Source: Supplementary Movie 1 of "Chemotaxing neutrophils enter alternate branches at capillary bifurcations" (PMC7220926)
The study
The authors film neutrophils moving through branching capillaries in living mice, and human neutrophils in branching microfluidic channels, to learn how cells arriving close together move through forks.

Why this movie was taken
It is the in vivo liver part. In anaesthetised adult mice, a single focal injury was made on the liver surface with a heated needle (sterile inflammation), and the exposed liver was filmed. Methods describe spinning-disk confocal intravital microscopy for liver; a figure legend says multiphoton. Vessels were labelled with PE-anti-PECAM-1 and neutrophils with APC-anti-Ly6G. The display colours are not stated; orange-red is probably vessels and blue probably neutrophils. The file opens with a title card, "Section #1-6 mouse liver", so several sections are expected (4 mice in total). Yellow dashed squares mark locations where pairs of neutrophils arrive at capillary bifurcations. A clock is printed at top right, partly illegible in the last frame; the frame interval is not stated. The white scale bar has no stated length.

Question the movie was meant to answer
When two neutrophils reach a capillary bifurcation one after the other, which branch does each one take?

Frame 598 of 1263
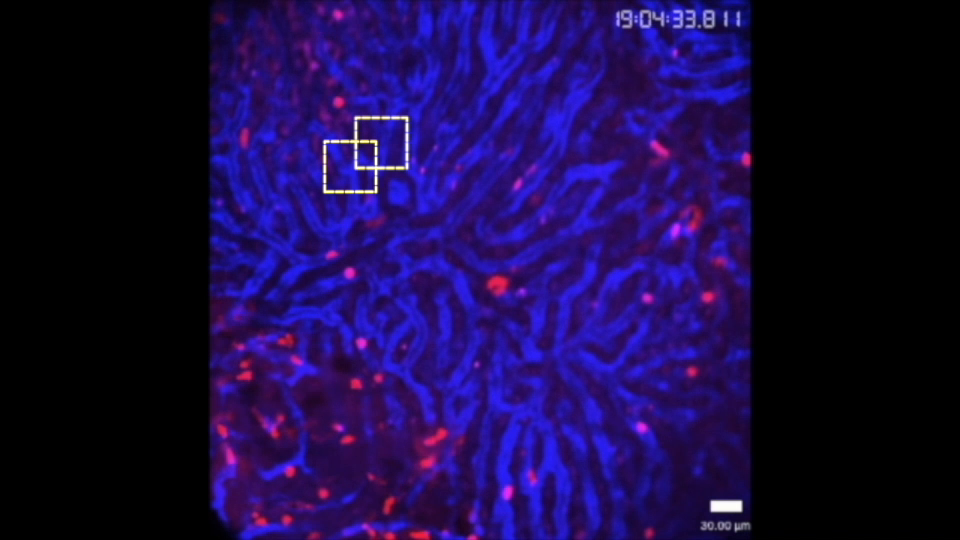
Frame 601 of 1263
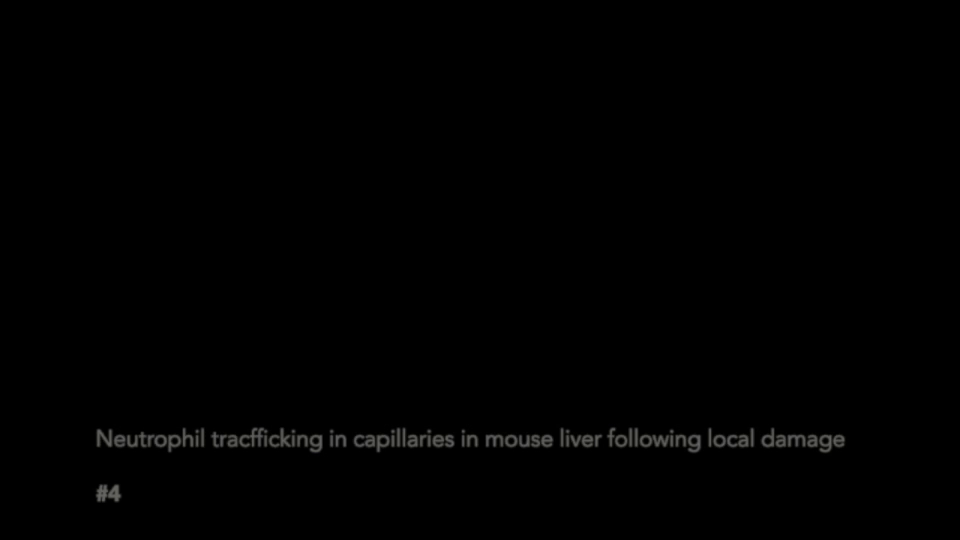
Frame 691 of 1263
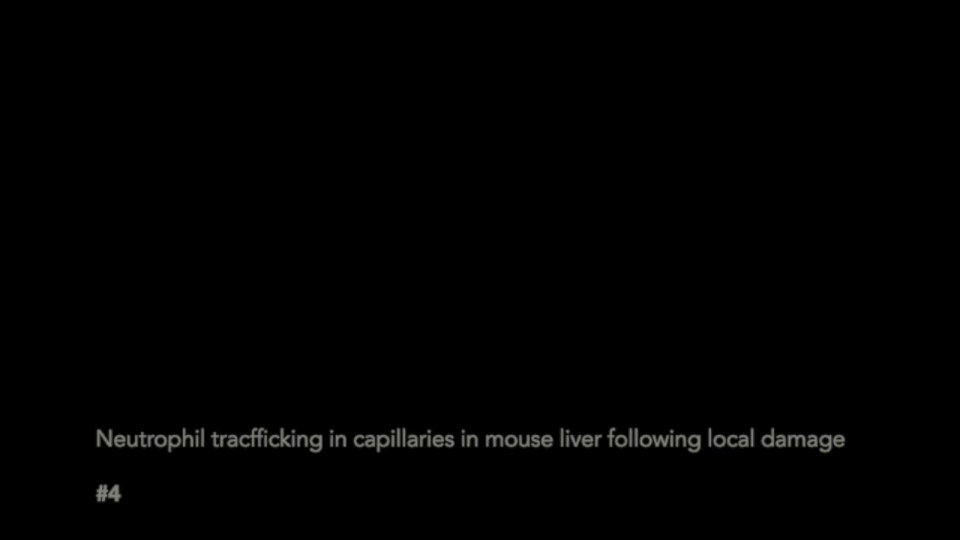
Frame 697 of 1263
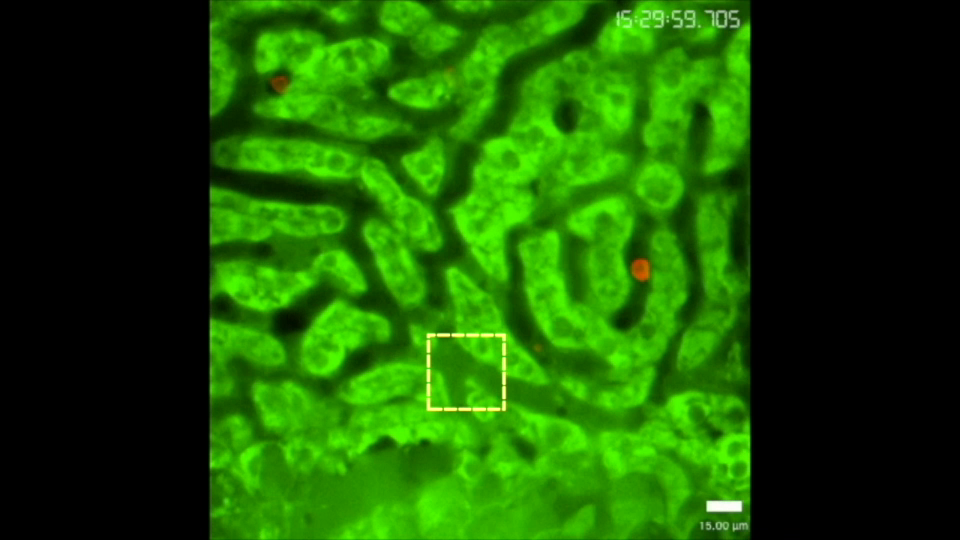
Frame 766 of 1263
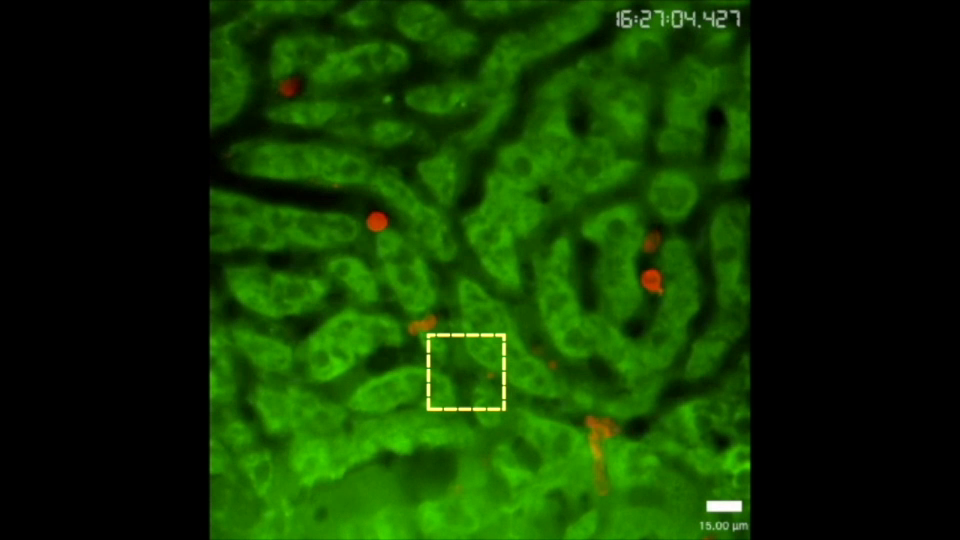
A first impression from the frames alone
The leader's effect may be short-lived: closely spaced followers diverge, later cells reuse the branch. Seen, as traced in the notes: in section 4 a lone cell exits toward the damaged zone around 15:50-15:55, a later leader reuses that exit by 16:10, and its close follower takes the other sinusoid by about 16:12. In section 3 a neutrophil reuses the leader's arm about six minutes later; in section 1 a third cell follows the second into an occupied arm. Inference: the leader may impose a brief bias that decays when it clears the vessel or when attractant is replenished. The decay time could separate plugging, which should end with clearance, from attractant depletion, which could last longer. The third cell in section 1 is a counterexample or implies that two occupied arms cancel.

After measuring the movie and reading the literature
Neutrophils tend to avoid an occupied branch
In one recording of human neutrophils in a channel network, a cell reaching a fork usually avoided the branch used by the previous cell if only that branch held a cell (63 of 77 pairs), but not when both branches had emptied and more than 2 minutes had passed (43 of 92); the liver clips alone cannot show this.

When a neutrophil meets a fork soon after another has passed, this paper shows it tends to take the other branch. The first reader suggested the influence is brief. The decisive tests, a measured gradient or flow after clearance, a second donor, and timed pairs in the liver, could not be run here.

The section 4 events are seen. One neutrophil leaves by the lower vessel at 15:52-15:57. Near 16:08 another uses the same exit, and its companion turns right by 16:12 with the leader still in the lower vessel. That is one pair and one reuse. The first cell was probably not naive: it seems to have come out of the right arm, backed up the feeding vessel and returned, with another neutrophil entering the right sinusoid as it turned down. Section 3's reuse after six minutes is visible but identities are insecure. In section 1 the third cell follows the second into an occupied arm as the other arm empties, a genuine exception that the paper scores 'same'. The liver clips alone cannot show a decay.

The paper's in vitro network movie could be scored: 283 consecutive pairs at 63 forks, one recording. Alternation was about 80% for gaps up to 2 min and near the shuffled 53% beyond 3 min. It was 63 of 77 when only the leader's arm held a cell, 37 of 71 when both did, and 43 of 92 when both were empty with gaps over 2 min. At gaps of 2-8 min it was 38/47 with the arm occupied and 13/25 with both empty (p=0.015, not corrected for shared forks and not repeated on the filtered pairs). Removing pairs with unaccounted cells left 56/68 versus 33/75 for the broader comparison.

Several results speak against occupancy alone. Close spacing had its own effect, at least as large. All six very close pairs with both arms empty still alternated. Alternation was only 68% when the leader itself was in the arm. The tracker recovered the authors' example 6 of 6 but made errors at a crowded fork, and my overall 57% is below the paper's per-fork values.

So the influence looks brief, and a resident cell blocking flow or diffusion is a reasonable but untested cause; a memory of up to about two minutes remains possible. The source already gives the end points, 95-100% with the leader near and about 50% without (Fig. 3d). What is left as new is the time axis, the matched-gap comparison and the both-occupied case.

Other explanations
1. A short memory (attractant depletion or similar) that fades with time since the leader, not with its exit. For: gap <=2 min effect +1.43 with occupancy in the model; 6/6 alternation with both arms empty at gap <=2 min. Against: at gaps of 2-8 min occupied and empty arms differ (38/47 v 13/25). A memory of about 2 min or less is not excluded; one lasting many minutes finds no support. 20%.
2. Chance or fixed branch preference. Sufficient for the liver clips alone (one close pair, one reuse in section 4). Against in Movie 4: short-gap alternation (82% and 79%) exceeds the within-fork shuffle (95% ranges 35-68% and 38-75%). The shuffle does not preserve slow trends. 5% for Movie 4.
3. Tracking error. For: the control fork was 6/6 only at a setting chosen after seeing it fail at another; at a second, crowded fork I inspected (329,275), settings disagree (one finds a right turn at frame 58, the chosen one does not) and a cell that lingered left then seemed to go right was scored left. A missed cell turns L-R-L into a false 'same' at a longer gap; 45 of 283 pairs had an unaccounted cell. Against: gap and occupancy patterns agree at three settings, and dropping those 45 leaves 56/68 versus 33/75. 12% as the main cause.
4. Attraction along the leader's path after clearance. For: 33% alternation at 8-12 min (shuffle 38-64%), leader gone or track ended 41% (n=81; 38% of 61 in the filtered set), other arm only occupied 12/37. Against: rival 3 and occupancy of the other arm can each explain these. 3%.
5. Hydraulic versus diffusional blocking: not separable here.

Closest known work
Nearest, opened: PMC7220926, the source. Same: alternation when the leader is near or in a branch, about 50% for lone arrivals. Left as new: a time axis, occupied versus empty arms at gaps of 2-8 min, and both arms occupied, all from one of its own movies.
PMC5789854 (opened by search terms): human neutrophils in mazes, convergent or divergent by chemoattractant; no consecutive-cell rule in the passages returned.
PMC4794234 (abstract only): self-generated gradients leave cells behind the leaders undirected; related to the depletion rival.
PMC10150694 (abstract only): single HL60 cells at symmetric forks; cell-intrinsic.
Three searches found no alternation-versus-gap curve; a limited search of open papers.

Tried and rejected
First tracker missed one of six control cells; detection and fork rules were changed. Of three later settings, two recover 6/6 and one misses a cell; the occupancy analysis in a check uses one of the 6/6 settings. The 33% dip at 8-12 min is not claimed as following, because missed cells produce it. The 12/37 result (p=0.047) weakens to 11/30 (p=0.20) in the filtered set. 'Two occupied arms cancel' fails for section 1 (left arm emptying) but fits the Movie 4 average (37/71). No decay constant was fitted; gap and occupancy are correlated, and the bins and the 2-8 min window were chosen after seeing the data.

